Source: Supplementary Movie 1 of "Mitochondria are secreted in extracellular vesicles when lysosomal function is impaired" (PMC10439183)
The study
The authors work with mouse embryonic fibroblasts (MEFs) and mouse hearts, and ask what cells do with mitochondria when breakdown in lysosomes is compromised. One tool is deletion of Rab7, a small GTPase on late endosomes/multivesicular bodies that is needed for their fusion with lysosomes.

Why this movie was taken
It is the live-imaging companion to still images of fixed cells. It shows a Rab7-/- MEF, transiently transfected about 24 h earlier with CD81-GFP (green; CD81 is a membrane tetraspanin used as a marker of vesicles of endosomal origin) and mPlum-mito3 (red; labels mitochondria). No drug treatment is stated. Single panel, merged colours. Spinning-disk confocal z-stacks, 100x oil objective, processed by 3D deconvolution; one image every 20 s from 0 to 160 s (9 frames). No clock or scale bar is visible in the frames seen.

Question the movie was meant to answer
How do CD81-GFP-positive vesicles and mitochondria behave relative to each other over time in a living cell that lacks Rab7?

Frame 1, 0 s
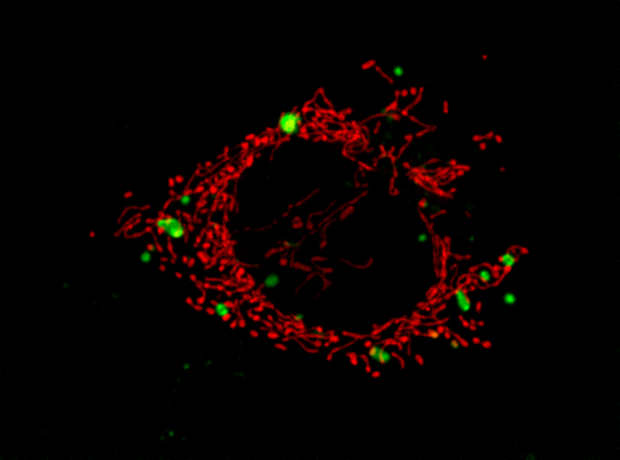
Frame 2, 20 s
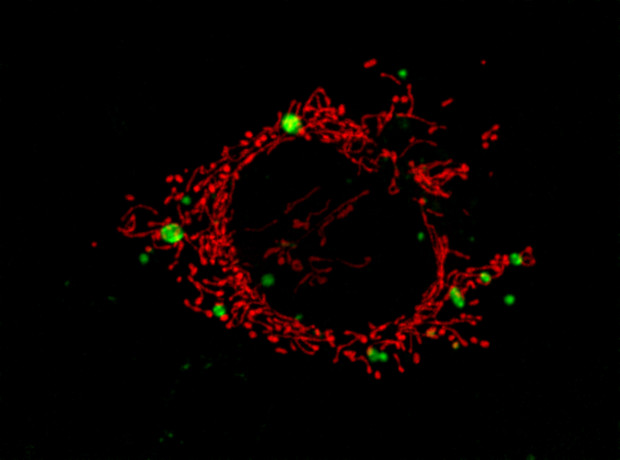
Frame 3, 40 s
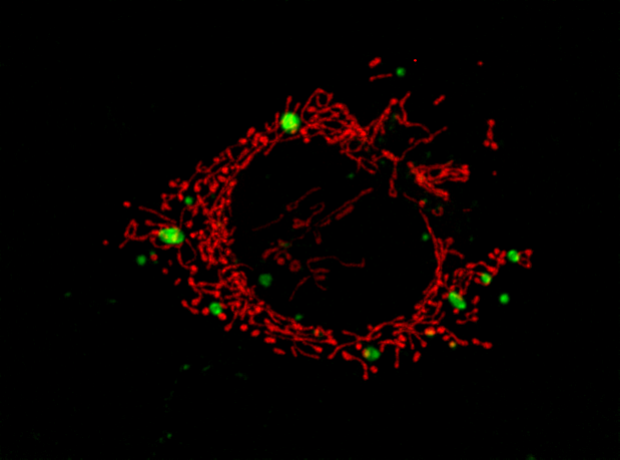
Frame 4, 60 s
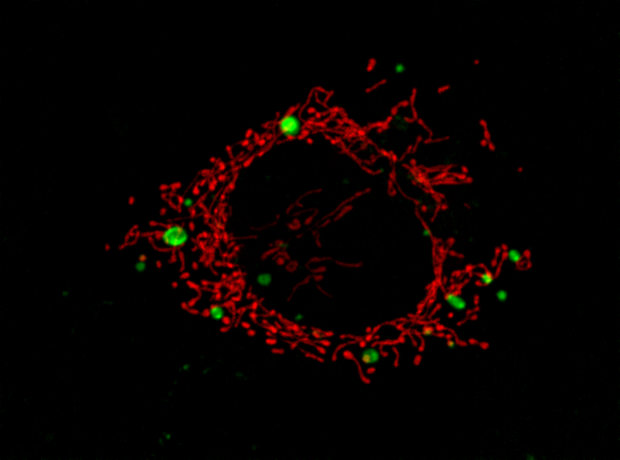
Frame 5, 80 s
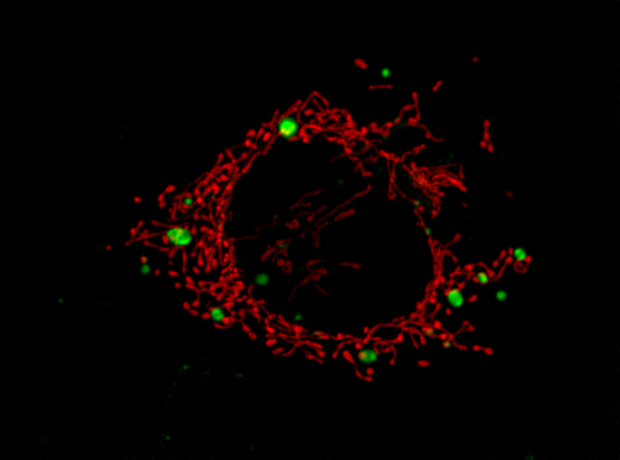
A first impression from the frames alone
A mitochondrial cap stays at one end of a CD81 body and turns with it. Seen: an mPlum spot keeps its place at or near one end of this body for all nine frames, while a crossing tubule leaves and the body joins a touching CD81 vesicle (20-40 s). When the long axis swings at 80-100 s, the spot swings too. Inference: the spot is enclosed, partly engulfed or firmly tethered, since a tubule lying over the body would not be expected to follow the turn. The polar position is unexplained: a well-mixed endosome lumen would not keep cargo at one pole. Possible causes are a stalled engulfment cup, an intact fragment too large to mix, or a stable membrane contact. If the 20-40 s joining was fusion, endosomes would still fuse with each other here without Rab7.

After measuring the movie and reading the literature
Mitochondrial spot rides one end of a vesicle
In one cell lacking Rab7, one of sixteen CD81-marked bodies carries a single mitochondrial spot at the same end for all 160 seconds and loosely follows its turns, but the source paper already shows this same vesicle with arrowheads, and the images cannot say whether the mitochondrion is inside it or stuck to its outside.

What cannot be tested comes first. Whether this mitochondrion is inside the vesicle, and whether two vesicles fused, needs single z-planes, faster imaging or electron microscopy of this body. The movie is a merged image of one cell every 20 s, and the paper's other movie is unrelated.

When lysosomal breakdown is blocked, these authors propose, cells place mitochondria in CD81-positive vesicles and export them. The finding concerns one such vesicle at the lower edge of the mitochondrial network.

What is seen. In 1 of 16 CD81 bodies a single mitochondrial spot stays at one end in 9 of 9 frames. Its distance from the centre varies by 4.8 px, less than for 43 of 44 nearby mitochondrial maxima. The network is crowded: with the same moving outline placed elsewhere, some mitochondrion is present throughout in 16% of 2142 positions, but one that keeps a steady off-centre distance in only 0.4% (cut-offs post hoc). Two other mitochondria overlapped this vesicle and left within 20 s. The spot's bearing follows the long axis better than shuffled axes (19 versus 39.5 degrees, post hoc p=0.001). The following is loose: between 120 and 140 s the axis turned 61 degrees and the spot 13, when the vesicle was almost round. Drift, repeated frames and saturation do not explain it.

What is inferred. Physical association is the best reading for this one body, about 80%. Enclosure is not shown, and the edges lean against it: red extends beyond green in 8 of 9 frames, whichever threshold is used, though colour registration could not be checked. A cap, cup or tight contact fits at least as well. Endosomes elsewhere remain in contact with mitochondria for 3-5 minutes, where engulfment was not observed. The polar position needs no special mechanism, since the fragment is large for the vesicle; the paper's electron micrograph shows such a case.

The joining at 20-40 s is a real change of outline, but green falls 20% and two green maxima remain. Two overlapping vesicles, one carrying the mitochondrion, would explain the polar spot too. It is not evidence for fusion without Rab7.

What is known. Figure 3c row ii of the source paper is this vesicle at these nine times, with an arrowhead on this spot, read in the text as recruitment and sequestration. Complete and partial engulfment by endosomes was shown earlier by tomography. Only the measured persistence and loose turning, in one vesicle, are unstated in what I read. The observation is sound, already published as a picture, and does not settle a mechanism.

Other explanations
1. Chance overlap (about 10%). For: persistent red of some kind in 15.8% of placements, and in 4 of 16 real bodies. Against: off-centre and steady in only 0.4%.
2. Two overlapping vesicles, only one carrying the mitochondrion (about 45%, compatible with the main explanation). For: two green maxima and 20% green loss after the joining. Against: smooth outline in frames 3-7; one vesicle's wall also gives two maxima; volume-conserving fusion would shrink projected area by a similar amount (my estimate about 18%, seen 14%).
3. The fragment slides along the wall rather than turning with the body: not separable at 20 s; the 61 versus 13 deg step at 120-140 s favours this for that interval.
4. Colour bleed-through (under 3%): 3 isolated bodies show no red in any frame.
5. Drift, bleaching or repeated frames (under 2%): a check.

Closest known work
Nearest: PMC10439183 (source; passages opened): the same spot on the same body, arrowheaded. Left as new: only the wording and measurement of the persistence and loose turning, n=1.
PMC5290275 (opened): FCCP-treated Atg5-/- MEFs; tomography of mitochondria within, and one partly engulfed by, Rab5 endosomes. Same kind of event; Rab7-competent cells, fixed.
PMC5847334 (opened): HeLa; endosomes stay in contact with mitochondria 3-5 min; engulfment into Rab5 endosomes not observed. So 160 s does not require enclosure.
PMC6262614 (opened): review; autophagosome-lysosome fusion persists in Rab7-KO mammalian cells. Endosome-endosome fusion is not tested there in what I read.
PMC8076251 (search opening only): endo-lysosome-mitochondria contacts in fibroblasts.

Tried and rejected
Fusion by conserved green: the 20% loss cannot separate fusion from overlap. Green rim as proof of enclosure: not resolved. Loose placement test: 16% pass, indecisive, so a stricter one was run. A general behaviour of CD81 bodies: rejected, 1 of 16. Progressive sinking into the body: only frame 9 breaks the pattern. Size in micrometres: not given, as the legend states no length for the Fig. 3c bar. Scripts in checks failed; the crop in a check missed the body.

